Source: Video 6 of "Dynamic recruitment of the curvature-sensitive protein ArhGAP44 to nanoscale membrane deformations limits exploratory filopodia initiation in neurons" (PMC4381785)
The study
The authors use cultured rat primary hippocampal neurons to ask what part ArhGAP44 plays in the behaviour of dendritic filopodia, the thin, actin-containing protrusions of dendrites. ArhGAP44 is a brain-enriched protein with a membrane-curvature-sensing N-BAR domain and a GAP domain acting on the small GTPases Rac1 and Cdc42. They alter its level and film live dendrites.

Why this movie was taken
It is one of several time-lapse examples of dendrites under different treatments. This neuron was co-transfected at 7 days in vitro with RNA directed against ArhGAP44 (knockdown) and a cytosolic fluorescent reference, then imaged live at 12 days in vitro on a spinning disc confocal microscope. There is a single greyscale panel; the signal is taken to be the cytosolic reference, which fills the cell and shows its shape, not ArhGAP44 or actin. One frame every 60 s, 9 frames, printed clock 0 to 8 min. Scale bar 2 µm. No untreated control is shown in this file.

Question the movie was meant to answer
In a neuron with ArhGAP44 knocked down, does the outline of the dendrite change over several minutes, and if so where, when and in what way?

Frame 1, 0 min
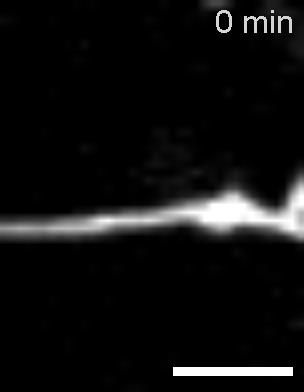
This stretch of dendrite belongs to a hippocampal neuron at an age when, in culture, dendrites are still sampling their surroundings with filopodia, some of which later become spines. A filopodium forms when actin polymerizes against the membrane and pushes it outward, while membrane tension and bending stiffness resist. Rac1 and Cdc42 drive that polymerization, largely through Arp2/3 activators. ArhGAP44 should restrain it: its N-BAR domain can bind curved membrane, and its GAP domain speeds GTP hydrolysis, switching Rac1 off there. With ArhGAP44 knocked down, this local brake is presumably weakened; mice lacking the same protein, also called RICH2, have disinhibited synaptic Rac1 (PMC4788860). The movie asks whether the dendrite's outline becomes more active.

At the start, the dendrite has no long filopodium within the field. The shaft is thin, 0.2 to 0.3 µm across at half its brightness and so probably near the limit of the optics, and smooth-sided over much of its length. It then widens into a varicosity about 1 µm long, where the cytosolic fill is brightest because more cytoplasm lies there. The varicosity carries a short, blunt peak on one side, which could be a nascent protrusion, a retracted one or a stable bump; one frame cannot tell. A second projection is cut off by the field edge. The fill reports cell volume, so actin and Rac1 activity remain inferred, as does the extent of knockdown.

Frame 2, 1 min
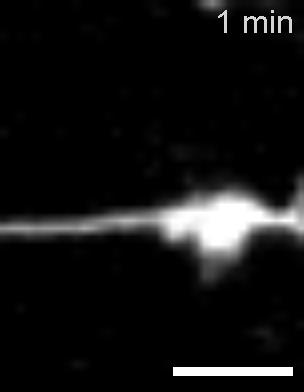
The dendrite is pushing out new membrane at the varicosity, on the side opposite the blunt peak. Within one minute its previously almost flat flank has bulged into a broad-based, tapering protrusion reaching about 0.8 µm, and a smaller bump has appeared beside it, where the shaft had been smooth. An average of at least 0.8 µm/min is well within what actin polymerization can drive. The wide base suggests a branched, Arp2/3-type network pushing a patch of membrane, as expected if Rac1 is less restrained, but neither is labelled. The dim tip is probably too thin to hold much cytoplasm.

The varicosity has also lengthened to roughly 1.7 µm, while the nearby shaft looks slightly thinner and dimmer, so cytoplasm or an organelle may have moved in; a focus shift could add to the difference. The original peak has broadened into a dome rather than extending, so it was neither a fixed bump nor a growing filopodium.

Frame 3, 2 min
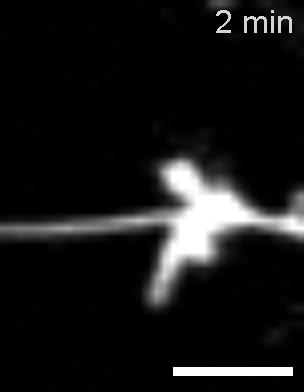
The varicosity now acts as a local hub for filopodium formation, extending membrane on both flanks while the neighbouring shaft stays smooth. The longer process, about 1.3 µm long and 0.35 µm wide, leaves where the smaller bump stood a minute ago. That bump probably elongated by roughly 1 µm in the minute, while the broad protrusion beside it lost its dim tip and became a blunt stub. With 60 s between frames, the old tip could instead have swung across.

On the opposite flank, a stubby process about 0.8 µm long has emerged beside the dome, which has narrowed into a blunt peak without losing height. Its rounded, cytoplasm-filled end resembles a spine head, but one frame says nothing about stability or a synapse.

Broad bulges giving way to narrower processes need not mean a switch from branched to bundled actin. Dendritic filopodia in other cultured neurons contain Arp2/3-branched filaments along their length (PMC9998662), although fascin, a bundling protein, has also been reported in them (PMC13590087). Narrow processes could therefore grow straight out of the branched network, and actin is unlabelled here. Clustering at one site suggests a local pool of polymerization machinery; without a control, the role of ArhGAP44 loss stays open.

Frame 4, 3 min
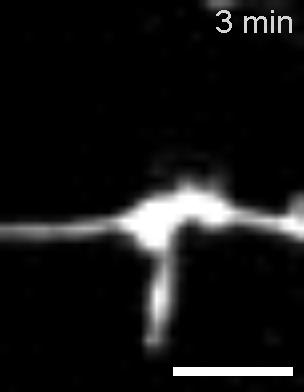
The varicosity is now remodelling selectively, lengthening one filopodium while taking back most of its other protrusions. The long process has advanced its tip by about 0.7 µm in the minute and now reaches roughly 2 µm from the shaft. It still leaves from nearly the same base, so this is growth of the same process, most simply by continued actin assembly at its tip. Its brighter mid-segment marks local cytoplasm, perhaps a slight swelling.

The round-ended process on the opposite flank has gone within 60 s, so its spine-like look did not mean stability; tilting out of focus is possible. That flank keeps two low peaks, one near the lost process's base and one where the blunt peak stood, so the membrane there has not fully relaxed. The blunt stub has also withdrawn, leaving a notch. The varicosity has meanwhile spread about 0.7 µm along the formerly thin shaft, which would fit cytoplasm draining back from the lost process. Competition for a limited pool of actin or membrane could couple growth to these losses, but that is a guess, and the link to ArhGAP44 loss remains untested here.

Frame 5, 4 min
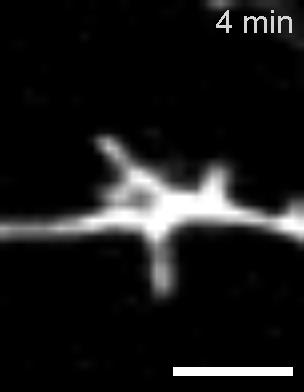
The varicosity has switched the side on which it grows: within a minute the long filopodium shrinks while new processes extend from the opposite flank. The old filopodium's tip has pulled back by roughly 0.9 µm, leaving about 1.2 µm, and its dimmer shaft holds less cytoplasm or lies partly out of focus. Retraction probably means that tip assembly fell behind rearward actin flow or disassembly.

Opposite it, a slender process about 1.4 µm long now slants away, with a short side arm near its base, so it may be branched or overlap a second protrusion. It leans the same way as the lost round-ended process and could be its successor, though its base lies farther along. A stubby process about 0.5 µm long stands where one of the low peaks was a minute ago, its tip about 0.3 µm farther out, so it most simply grew from that peak.

The hub as a whole has not shrunk. Its body has slimmed, but with its processes it covers about a fifth more area than at 3 min, and the adjoining thin shaft is brighter. Some material may have moved from the body into the new processes, yet more cytoplasm has entered the region or come into focus. This net growth argues against a simple trade within a fixed pool, and it does not tie the turnover to ArhGAP44 loss.

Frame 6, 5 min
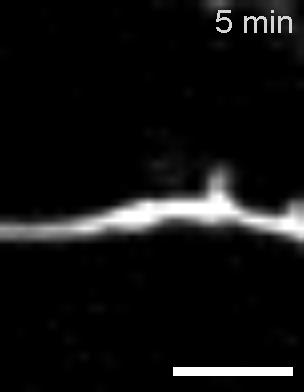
The dendrite has taken back most of its protrusions within a minute, leaving a nearly smooth shaft. The old filopodium (about 1.2 µm) and the slender process opposite it (about 1.4 µm, with its side arm) are both gone, so each withdrew at an average of more than 1 µm/min. Loss that fast probably needs actin disassembly and rearward flow, helped by membrane tension and perhaps by myosin-II, which pulls toward the base in other dendritic filopodia (PMC9998662), to outpace tip assembly. The shaft and remaining process stay sharp, so a general focus shift is unlikely, although single processes could have tilted out of plane. The faint haze on the slender process's side was already there at 0 min, before any process, so it is no sign of a hidden one.

The stubby process survives at the same site, still about 0.5 µm long and equally wide but dimmer. The varicosity has flattened into a thickened stretch about 2 µm long. The returning cytoplasm has not stayed there: the fill signal of the hub nearly halved while the adjoining shaft hardly changed, so material probably drained beyond the field or out of the focal plane.

Simultaneous loss on both flanks weakens my earlier idea of competition and better fits a local drop in assembly, perhaps through fluctuating Rac1 activity, which is not visible here.

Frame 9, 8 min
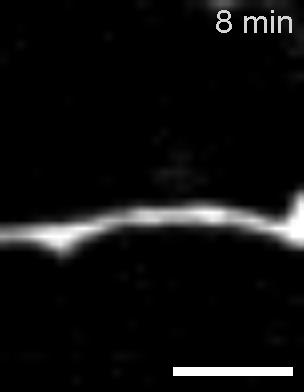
The dendrite has cleared its former hub of protrusions and, in the last minute, started to deform elsewhere. The stubby process was down to a nub of about 0.2 µm at 6 min and gone at 7 min, a slower withdrawal than that of the longer filopodia. The thickened stretch thinned over the same time to an almost smooth shaft about 0.3 µm wide, keeping only two slightly brighter spots. At 7 min the whole neurite was smooth and at its dimmest.

Between 7 and 8 min, about 2 µm along, where the shaft had been thin and smooth, a broad-based triangular bump rose about 0.3 µm on the opposite flank. The swelling at the field edge enlarged and brightened in the same minute. The hub's own signal barely changed then, so it was probably not the direct source of this cytoplasm; flow from beyond the field, or a slight change in focus, is more likely.

The bump resembles the wide bulges at 1 min and may be an early, branched-actin protrusion, but its fate is unseen. Its position weakens my idea of a fixed local pool of machinery; assembly sites may shift along the dendrite.

None of the filopodia followed at the hub survived to 8 min. Young filopodia in other cultures also turn over quickly, with reported lifetimes averaging about 10 min (PMC5476769), so attributing this to ArhGAP44 loss needs controls.

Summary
Dendritic filopodia grow when actin polymerization, driven by Rac1 and Cdc42, pushes membrane outward against tension. They shrink when disassembly and rearward flow win. ArhGAP44 should restrain growth by inactivating Rac1 at curved membrane, and here it was knocked down.

The neurite began with a thin, smooth shaft and one varicosity carrying a blunt peak (0 min). The varicosity bulged on its opposite flank (1 min), then carried processes on both flanks (2 min). One filopodium reached about 2 µm while a round-ended process vanished (3 min). That filopodium then shortened as new processes appeared opposite it, and the hub reached its largest outline (4 min). By 5 min only a stub remained; it shrank at 6 min and was gone at 7 min. By 8 min a small bump had risen about 2 µm along the shaft.

The hub and its protrusions grew and shrank together, from about 1.2 µm² at 0 min to 2.6 µm² at 4 min and 0.9 µm² by 7 min. Cytoplasm and membrane therefore probably entered the region and left it again, and did not merely pass between hub and protrusions, although focus and saturation limit this. Actin assembly probably drove the cycle, but neither actin nor GTPase activity was labelled.

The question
Yes, the outline changed, strongly and reversibly, so the movie answers the descriptive question clearly for this neurite. Change centred on the varicosity: bulging by 1 min, processes on both flanks at 2 min, the longest filopodium at 3 min, a swap of flanks at 4 min, loss of most processes by 5 min, a smooth neurite at 7 min, and a bump elsewhere at 8 min. Much of the thin shaft stayed smooth until then.

The movie does not show that ArhGAP44 loss caused this. It has one cell, no control and no measure of knockdown. In two companion movies of dendrites with the marker alone, one filopodium stood for 43 min, and another dendrite raised only low bulges over 8 min. Low bulging thus occurs without knockdown, and the difference in extent is suggestive, but these are chosen examples. Sixty-second sampling may miss whole events, and processes tilting out of focus could mimic loss.

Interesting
1. The active site may move. The hub's leading margin advanced about 1.6 µm along the shaft from 0 to 4 min, and the 8 min bump arose farther the same way. A travelling actin patch or organelle could recruit assembly, or two sites could be independent, since the shaft between was smooth at 7 min. Confidence is low. Film actin and mitochondrial markers with the fill, every few seconds.

2. Processes on opposite flanks vanished within the same minute (4 to 5 min), while a stub beside them lasted to 6 min. A shared local signal, such as calcium or falling Rac1 activity, could coordinate them. The loss is fairly certain, the coordination is not. Pair faster z-stacks with a calcium or Rac1 sensor, and compare with chance timing.

3. The swelling at the field edge was large at 0 min, smaller from 1 to 7 min, and large again at 8 min, when the distant bump appeared. It stayed small at 6 and 7 min although the hub was already quiet, which weakens a simple exchange between the two. A wider cytoplasmic surge or a focus change could raise bump and swelling together. Confidence is low, because it is cropped and bright areas are saturated. Image a wider field unsaturated, and photoactivate the fill to trace its flow.

